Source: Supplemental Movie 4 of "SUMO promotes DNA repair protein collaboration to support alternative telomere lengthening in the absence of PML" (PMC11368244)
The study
The authors ask whether the small protein modifier SUMO has a role in ALT cells without PML protein and PML bodies. They use SUMOylation inhibitors, telomere-specific DNA breaks, and a chemical dimerizer that links a chosen protein to telomeres in living cells.

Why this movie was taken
It tests one SUMO isoform, SUMO2, in the dimerizer system. The cell is a living PML-knockout U2OS (human osteosarcoma) cell expressing mCherry-eDHFR-SUMO2 and 3xHalo-GFP-TRF1; TRF1 is a telomere protein and marks telomeres. The dimerizer (TFH), which binds both eDHFR and Halo, was added after the first time point. Left panel: composite, SUMO2 magenta and TRF1 green; middle: SUMO2 alone; right: TRF1 alone. Spinning-disk imaging, z-stacks about every 5 min; the printed clock runs from 0 to 184 min. A white box marks a region picked by the authors. Scale bars 5 µm.

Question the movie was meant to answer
After the dimerizer is added, what happens over time to the distribution of SUMO2 and to the number, size, brightness and movement of the TRF1 foci?

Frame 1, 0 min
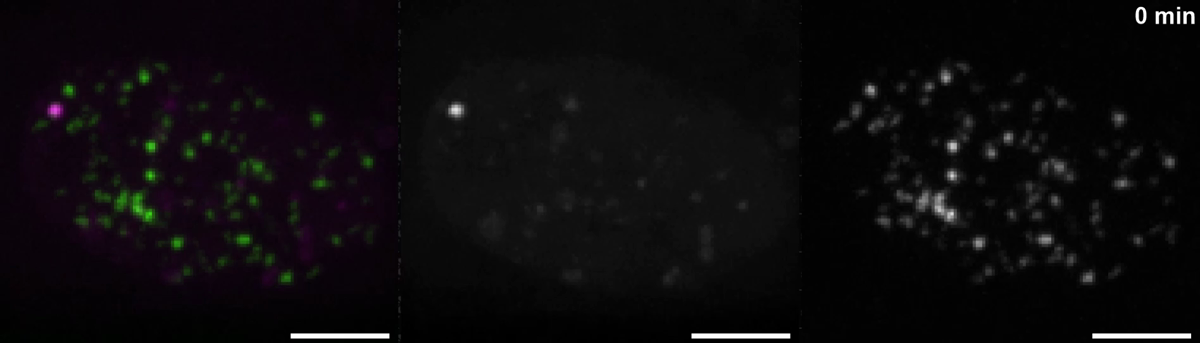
This nucleus belongs to an ALT cancer cell, which lacks telomerase and maintains its telomeres by recombination-based copying from other telomeric DNA. In ALT cells generally, telomeres gather in PML bodies, where SUMO attached to proteins and SUMO-interacting motifs hold many weak partners together. Here PML is knocked out, so the experiment asks whether SUMO2 brought to telomeres can cluster them without that scaffold. TRF1 binds the duplex telomere repeats and carries Halo; the dimerizer will bind Halo covalently and capture eDHFR-SUMO2 at its other end.

Before the dimerizer, the two proteins are largely separate. TRF1 marks many dozens of small telomere foci scattered through the nucleus. Their uneven brightness fits the variable telomere lengths known in ALT cells, and a few foci lie close together, though some may only overlap in projection. SUMO2 is spread faintly through the nucleoplasm, with weak patches and one bright body near the nuclear edge. That body has little TRF1, and without PML it cannot be a PML body; it may be another SUMO-rich assembly or an aggregate of the fusion protein. Most telomeres show no obvious SUMO2 enrichment, so this is the baseline for judging recruitment and any later fusion of foci.

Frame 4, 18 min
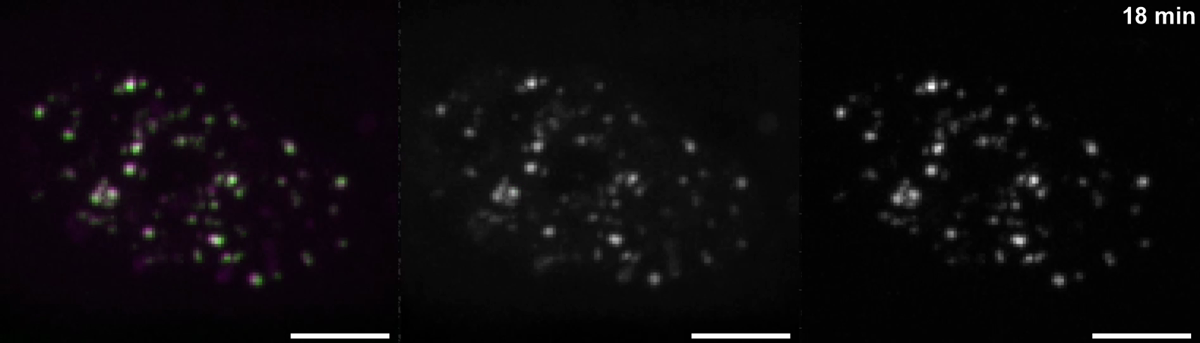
The dimerizer has now linked SUMO2 to the telomeres, and SUMO2 takes on nearly the same pattern as TRF1. The switch is quick after a lag: at 9 min SUMO2 is still diffuse, at 13 min faint SUMO2 foci appear at TRF1 sites, and by 18 min the foci are bright, with SUMO2 per unit TRF1 more than doubling in those last five minutes, while the nucleoplasmic haze has dimmed. The lag probably covers drug entry and Halo binding; freely diffusing eDHFR-SUMO2 is then captured from the nucleoplasm. The brightest telomeres generally gain the most SUMO2, as expected if bound TRF1 sets the number of docking sites.

Clustering has not visibly begun. TRF1 foci fall from about 80 to 55 between 0 and 9 min, before SUMO2 arrives, but the survivors are no larger or brighter, so a layer of telomeres has probably left the imaged volume rather than merged. One tight group of telomeres was already packed at 0 min and only loses members this way. Several pairs also touch at 9 min, so those contacts cannot be credited to SUMO2. The bright SUMO2 body has gone by 9 min too, together with most telomeres near it; it may have left the imaged volume or dissolved, and so is not an evident source of the telomeric SUMO2.

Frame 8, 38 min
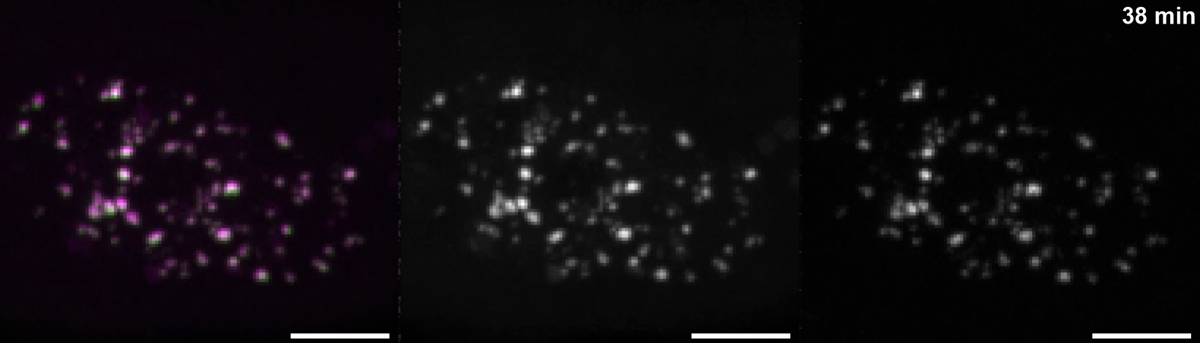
The telomeres fill with SUMO2 and then stop gaining, while clustering remains local. SUMO2 foci brighten over the first ten minutes, and from about 28 min SUMO2 per unit TRF1 is nearly flat, with even small telomeres carrying obvious SUMO2. TRF1 shows no matching rise, so the dimerizer has been adding SUMO2 to TRF1 already in place, probably until the docking sites were close to full.

A few neighbouring telomeres do come together. Beside the central TRF1-poor region, two bright foci about 0.75 µm apart at 18 min touch by 23 min, stretch into a row, then pack into one compact body by 38 min. This could be the start of fusion, but the same two were touching at 9 to 13 min, before visible recruitment, so overlap in projection or ordinary chromatin motion could also bring them together.

The early tight group now adjoins two bright foci where there had been a faint SUMO2 and TRF1 streak. Two telomeres stood in much the same place at 0 min, so they have probably moved back into the imaged volume rather than condensed. Other foci also reappear, and TRF1 foci rise from about 60 to 75. SUMO2 recruitment therefore runs well ahead of any clustering, which probably depends on chance encounters between slowly moving chromosome ends.

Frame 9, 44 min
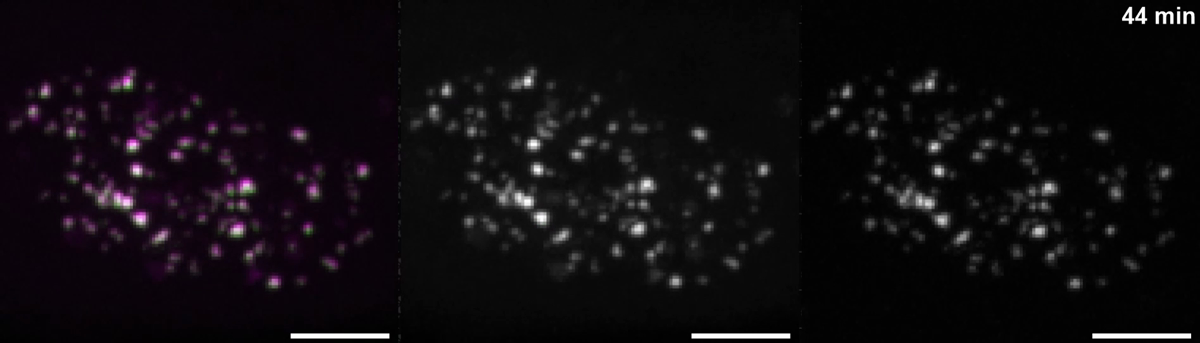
The telomeres are still meeting only locally, and most of this interval's change belongs to the nucleus. Nearly all foci shift the same way by about 0.6 µm while neighbours keep their order, and more telomeres come into view, mainly at the end of the nucleus that lost them after 0 min, so TRF1 foci rise from about 75 to 85. The nucleus has probably drifted or tilted back into the imaged volume. Neither the shared displacement nor the rise in number should be read as SUMO2 acting on telomeres.

Relative to their neighbours, two bright telomeres in the early tight group draw closer and now touch, while the bright focus beside them stays apart. This looks like docking, but they have not rounded into one body. The compact body formed earlier beside the TRF1-poor region remains compact, which is what fusion or tight docking would give.

Elsewhere an elongated focus inside that region resolves into two telomeres, each carrying both TRF1 and SUMO2. The newly visible telomeres already carry SUMO2, so loading has not been confined to those in view, and the close match with TRF1 fits loading near its plateau.

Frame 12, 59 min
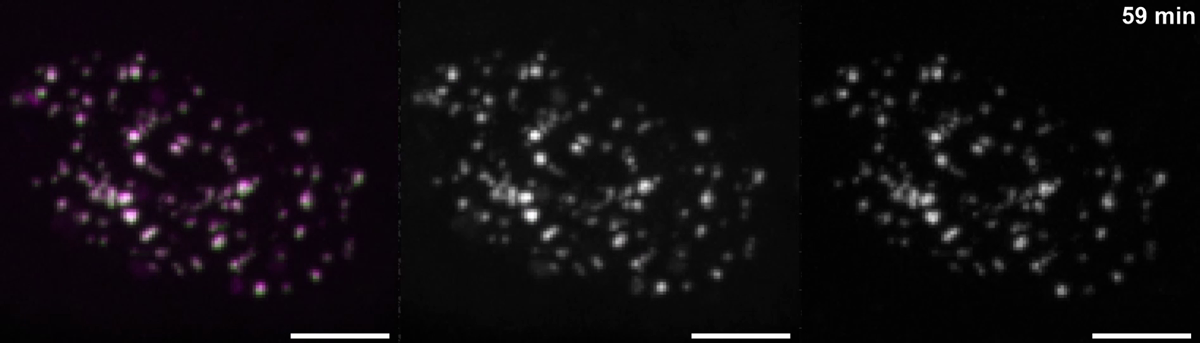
Telomeres continue to make local contacts, with no general collapse into large clusters. Inside the TRF1-poor region, two neighbouring telomeres first move apart, to about 1 µm between centres, then approach steadily and touch by 59 min, still as two lobes. The bright focus beside the early tight group also closes part of its gap, from about 1.2 to 0.95 µm between centres, without merging. Another pair near the upper nuclear edge separates and comes back together, so contacts are not all one-way. This fits chance encounters from chromatin motion, with SUMO2 possibly making some contacts stickier through SUMO-interacting partners.

By 54 min, faint strings carrying both proteins extend from two bright foci. They persist at 59 min and could be stretched telomeric chromatin or small telomeres lining up.

Most shared movement is again nuclear: the whole pattern turns about 6° clockwise. SUMO2 brightness on telomeres changes little, supporting a loading plateau, while a few faint SUMO2 patches lack TRF1, so not all SUMO2 has been captured by telomeres.

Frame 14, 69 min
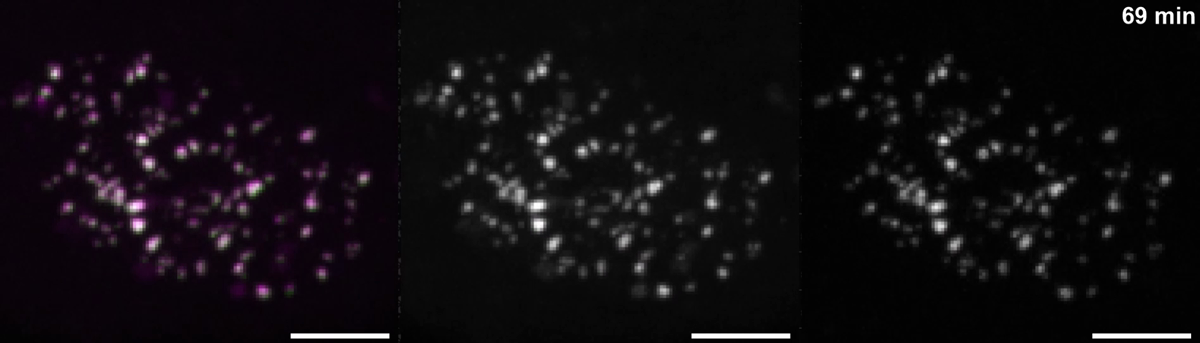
Telomere contacts are proving reversible, and clustering gains no clear ground over these ten minutes. The two telomeres inside the TRF1-poor region, which touched at 59 min, move apart by 64 min and stand as distinct foci at 69 min, so that contact was not fusion. Near the elongated bright focus at the region's edge, two small telomeres also drift apart. SUMO2 stays on all of them, so loading alone does not hold neighbours together; probably its weak bonds are too few here to resist chromatin motion.

The two brightest telomeres beside the early tight group keep their spacing, while the upper one shifts slightly away from that group and looks elongated.

The string near the upper bright focus now resolves into small separate foci, favouring telomeres lined up over one stretched fibre; the other has shortened and faded. Most remaining movement is shared nuclear drift. TRF1 foci remain numerous and SUMO2 loading looks unchanged.

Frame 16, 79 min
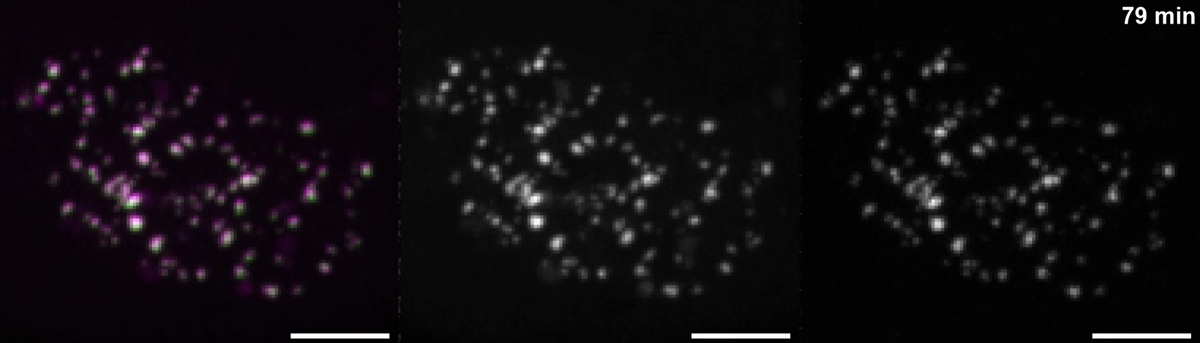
Telomeres keep making and loosening short-range contacts, without a lasting gain in clustering. The pair at the TRF1-poor region draws together at 74 min, then relaxes by 79 min but stays resolvable as two foci. Two small telomeres near the upper nuclear edge approach steadily and now almost touch. The two brightest telomeres do the opposite: a clear gap opens between them by 74 min and persists. The upper one instead abuts the early tight group, so its earlier shift away has reversed.

At the far edge of the TRF1-poor region, the elongated focus now looks two-lobed as a neighbour moves closer, which could be docking or simply rotation of an existing doublet.

These opposing moves, on telomeres that all still carry SUMO2, fit constrained chromatin motion with at most weak bridging between ends. TRF1 foci remain numerous and SUMO2 loading looks steady; small offsets between the two signals probably reflect movement between exposures or channel registration.

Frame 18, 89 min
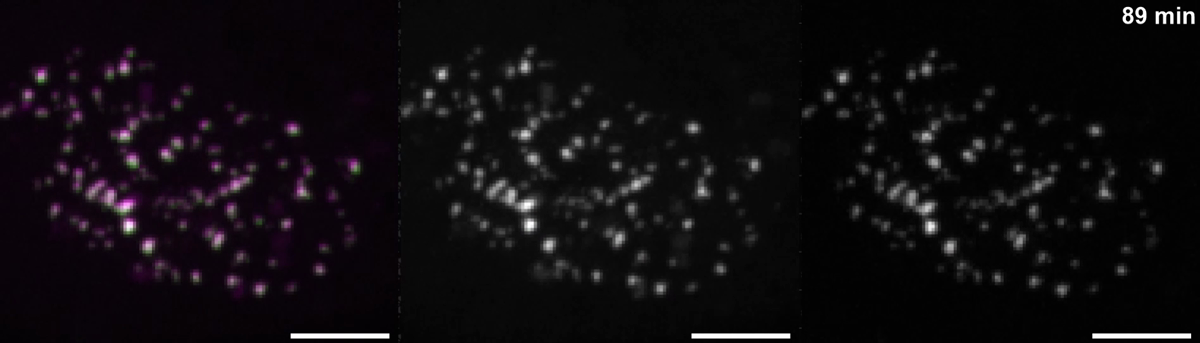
Telomeres that looked paired are coming apart again, so SUMO2 bridging still does not lock neighbours together. The compact body at the edge of the TRF1-poor region, packed since about 33 to 38 min, is drawn out into a chain, its two main lobes moving from about 0.45 to 0.65 µm apart; roughly 45 minutes of close packing under full SUMO2 loading was therefore docking or overlap, not completed fusion. The two small telomeres near the upper nuclear edge, almost touching at 79 min, separate steadily. The pair inside the TRF1-poor region closes up by 84 min, then opens again by 89 min. The two brightest telomeres do the reverse and return to about the spacing they had at 69 min. The early tight group loosens, resolving into two elongated bodies side by side, which suggests that it was a packed set of telomeres rather than one fused condensate.

Along the lower border of the TRF1-poor region, small scattered telomeres fall into a row that runs into the drawn-out chain. Local chromatin deformation against that border, possibly a nucleolus, could align them without any attraction, though weak SUMO2 contacts may contribute. TRF1 foci remain numerous and SUMO2 loading steady, while shared drift carries most of the pattern.

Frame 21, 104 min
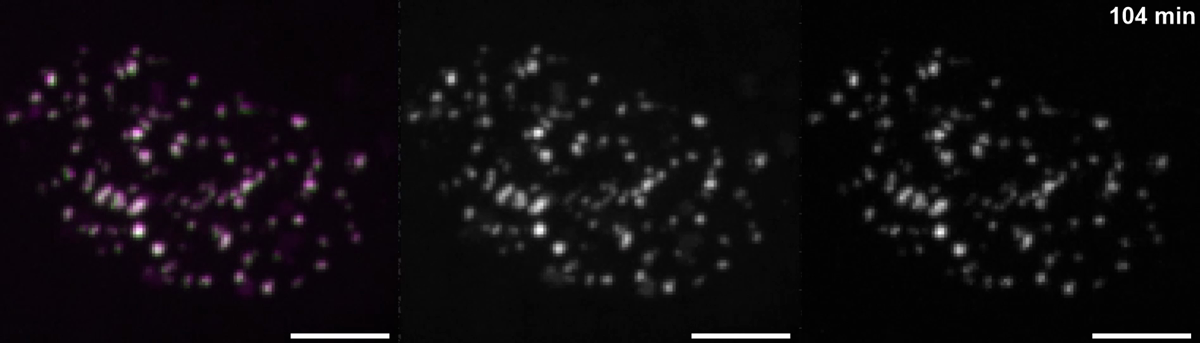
Telomeres keep exchanging neighbours, with some local gain but no general clustering. One telomere below the elongated chain closes its gap steadily and reaches the chain by 104 min, while a small one at the chain's other end moves off by 94 min and stays apart. The pair at the TRF1-poor region reverses its earlier opening: its two foci swing around each other and touch, still as two lobes, so this is contact rather than fusion.

The faint row along that region's lower border persists for these 15 minutes but bends into a curve. Telomeres that deform together without compacting are probably carried by shared chromatin, although weak SUMO2 bridges could help hold the row. The early tight group also persists as side-by-side elongated bodies, and the two brightest telomeres remain separate.

TRF1 foci are still numerous, and SUMO2 still matches them without obvious further gain. Stable loading alongside contacts that form and break suggests that available binding partners or encounter rates, more than SUMO2 recruitment, limit clustering.

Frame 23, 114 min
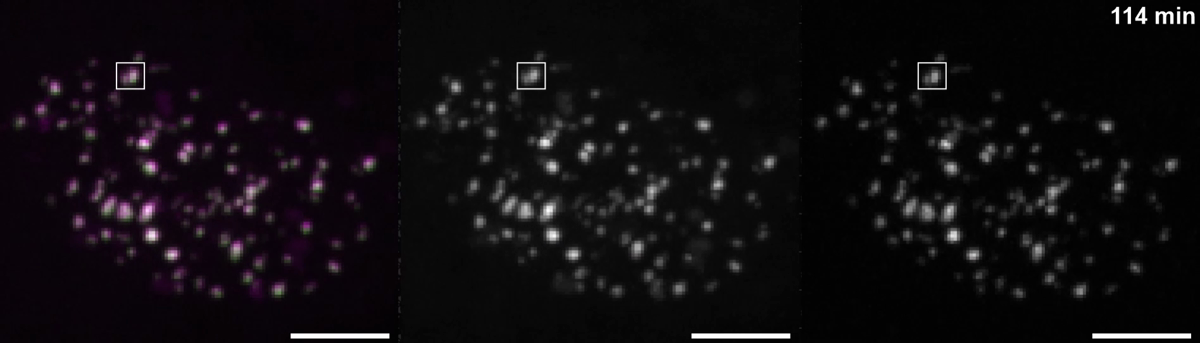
Two telomeres at the upper nuclear edge, in the region the authors boxed, are making close contact. They still form two lobes at 109 min, but by 114 min their TRF1 and SUMO2 signals overlap in one uneven body, with centres about 0.45 µm apart. This could be the start of fusion, with SUMO2 binding SUMO-interacting partners across the contact. However, a dimmer lobe remains visible, and the meeting has a history: the same two appear to abut from 9 to 44 min, starting before SUMO2 arrived, and then stand 0.6 to 0.9 µm apart. The pair must stay together and round up before it counts as fusion.

Elsewhere, contacts differ in stability. The pair at the TRF1-poor region draws a little closer over these ten minutes without blending, so proximity alone does not make telomeres coalesce. Below that region, a small telomere steadily separates from its brighter elongated neighbour. The early tight group remains side-by-side bodies, and its gap to the upper bright telomere widens slightly.

Shared nuclear drift still explains most movement. TRF1 foci remain numerous and SUMO2 loading steady, so any clustering is local and slow.

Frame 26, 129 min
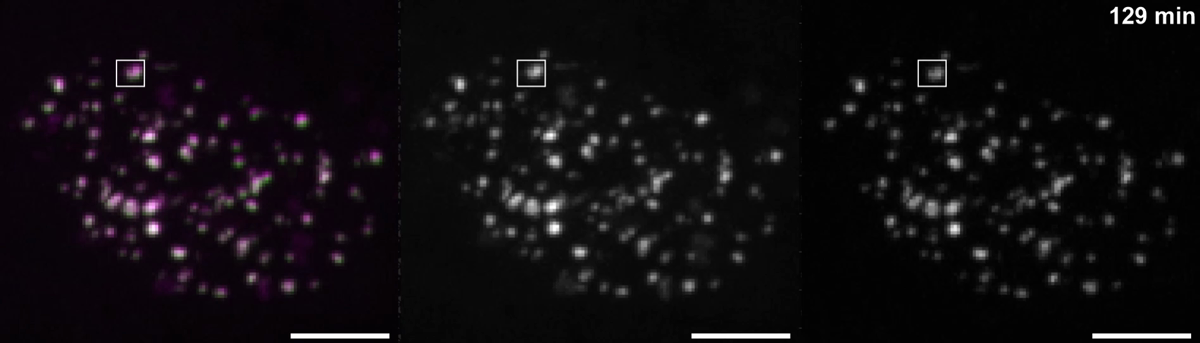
The boxed telomere pair at the upper nuclear edge is still an unstable contact. Its TRF1 and SUMO2 signals draw back into two lobes at 119 min and are pulled furthest apart at 124 min, to about 0.6 to 0.8 µm between centres, nearly their spacing before they met; by 129 min they have drawn into a shorter, still uneven body. SUMO2 contacts that hold while chromatin tugs on the two ends could produce this, but simple separation and re-encounter, or rotation of a doublet, could look similar.

Other contacts tighten too: the early tight group packs into a nearly continuous curved row, the two brightest telomeres move closer, and neighbours near the opposite nuclear edge line up into a column. Yet the pair at the TRF1-poor region opens by 124 min and remains two foci at 129 min, and the telomere that had reached the elongated chain from below moves off again. The upper bright focus rounds up as its string of small foci thins.

Telomeres thus pack locally but mostly keep their identity. TRF1 foci remain numerous, with no clear further SUMO2 gain.

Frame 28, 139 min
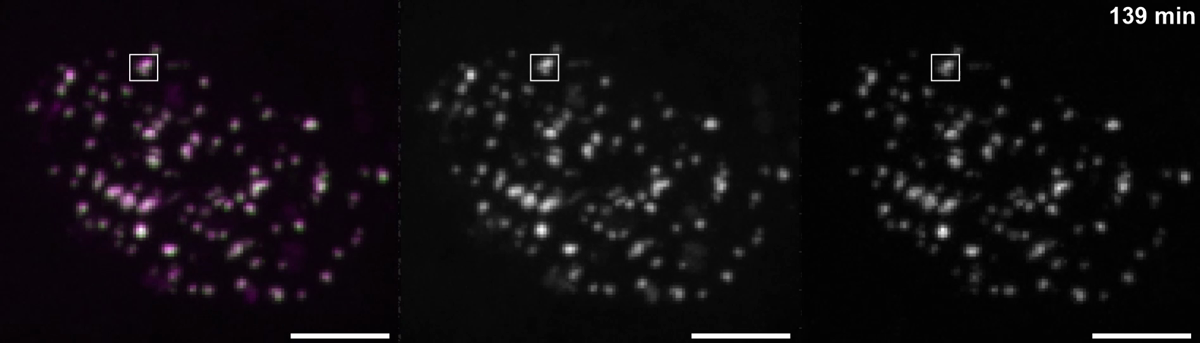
Telomeres are swapping neighbours within their local groups rather than building steadily larger ones. The brighter of the two upper bodies in the early tight group's row closes its gap with the next body, so the middle of the row is nearly continuous. The elongated body at the row's far end detaches over the same ten minutes, and the two brightest telomeres move apart again, from about 1.1 to 1.4 µm between centres.

The boxed pair is holding together better than before. It stretches slightly at 134 min, but its lobes stay within about 0.4 to 0.5 µm and are uneven and compact at 139 min, about ten minutes after they drew back together. Tight docking, perhaps assisted by SUMO2, fits better than completed fusion, though a tumbling doublet is still possible.

Elsewhere, two telomeres near the left nuclear edge draw closer by 134 min and hold, and the column near the opposite edge shortens. The string beside the upper bright focus reappears as separate foci, so its earlier thinning was not lasting consolidation. TRF1 foci remain numerous and SUMO2 loading steady, consistent with weak bridges that chromatin motion can break.

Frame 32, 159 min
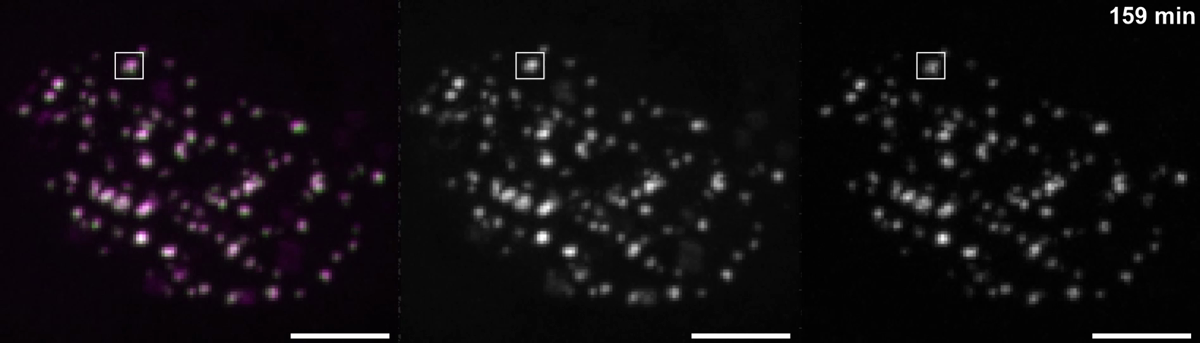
One telomere contact now looks more stable, although the nucleus as a whole is not gathering its telomeres into large clusters. The boxed pair keeps its lobes about 0.35 to 0.45 µm apart throughout these 20 minutes, drawn diagonally at 144 and 149 min and broader and less clearly two-lobed by 154 to 159 min. It has been compact for about 30 minutes, and its summed TRF1 signal stays within about 20% of that of the separate pair, so both telomeres are probably still there. It looks increasingly like fusion, but its TRF1 signal is uneven, so tight docking or end-on rotation remains possible.

Below the upper bright focus, a dim lobe seen at 139 min disappears by 144 to 149 min and the focus stays round. That focus was already round at 134 min, so a small neighbour probably passed by or shifted in depth; this is not good evidence that SUMO2 made two ends coalesce.

In the early tight group, the body at the outer end closes onto its neighbour, but the gap to the elongated bright telomere at the other end widens, and the bodies between stay distinct. The pair near the left nuclear edge also holds without merging. TRF1 foci remain numerous and SUMO2 loading shows no clear gain, so compaction is local and selective.

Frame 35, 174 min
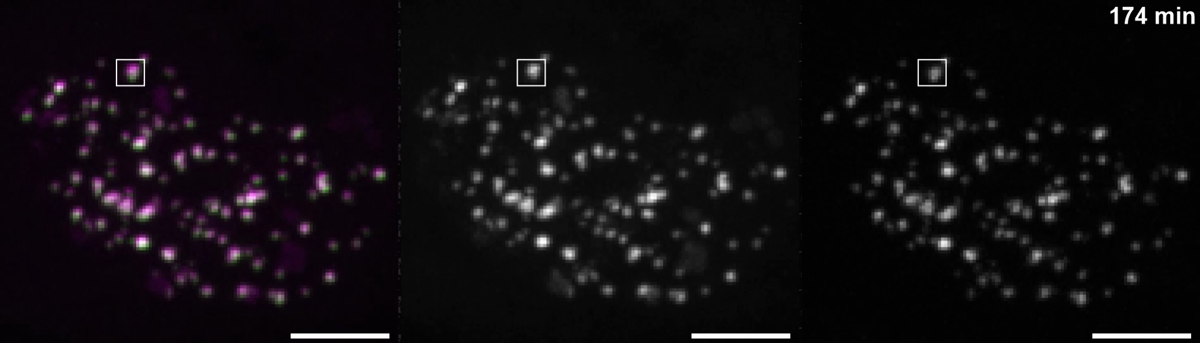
The telomeres are still exchanging close partners, and the boxed pair remains the best candidate for a lasting union. It has now been compact for about 45 minutes, although its TRF1 signal is still uneven, so tight docking is not excluded. The round focus below the upper bright focus shows a dim second lobe again at 164 min and then looks single by 174 min, as a closely held doublet or a small passing neighbour would.

At the TRF1-poor region, the upper telomere of the pair keeps its distance from its old partner, then moves close to a third telomere by 174 min. The elongated chain straightens and tightens while a small telomere on its upper side separates, and a bright neighbour below moves nearer. In the early tight group, the gap to the elongated bright telomere partly closes, while the two brightest telomeres swing out to about 1.75 µm apart at 169 min before returning to about 1.5 µm.

Strongly SUMO2-loaded telomeres thus still gain and lose contacts, as expected if chromatin motion competes with weak bridging. TRF1 foci remain numerous and SUMO2 loading steady.

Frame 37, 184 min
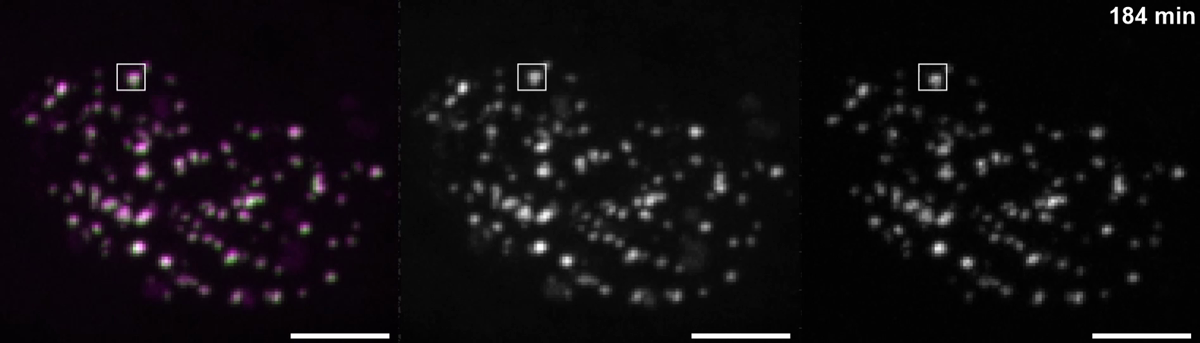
The telomeres end the movie still heavily loaded with SUMO2 and still mostly separate. The boxed pair stays compact at 184 min, with one dominant TRF1 peak and a weak shoulder, and can hardly be told from a single focus. After about 55 minutes in this compact state, it remains the best candidate for fusion. The focus below the upper bright focus stays a single body, while that bright focus now sits at the end of a curved string of small telomeres.

Other contacts still fluctuate. At the TRF1-poor region, the upper telomere stays beside its new partner and edges back toward its old one, making a row of three. The bright neighbour below the elongated chain approaches at 179 min, then backs off. The early tight group remains a row of distinct bodies, and the two brightest telomeres stand about 1.5 µm apart, against 0.9 µm at 64 min.

Overall, SUMO2 recruitment was quick and lasting, but clustering was slow, local and often reversible. TRF1 foci are not fewer than at the start, about 90 now against about 80, although the imaged volume changed early on. Weak SUMO2 bridging may stabilise a few chance encounters; without a no-dimerizer control, ordinary chromatin motion could explain many of them.

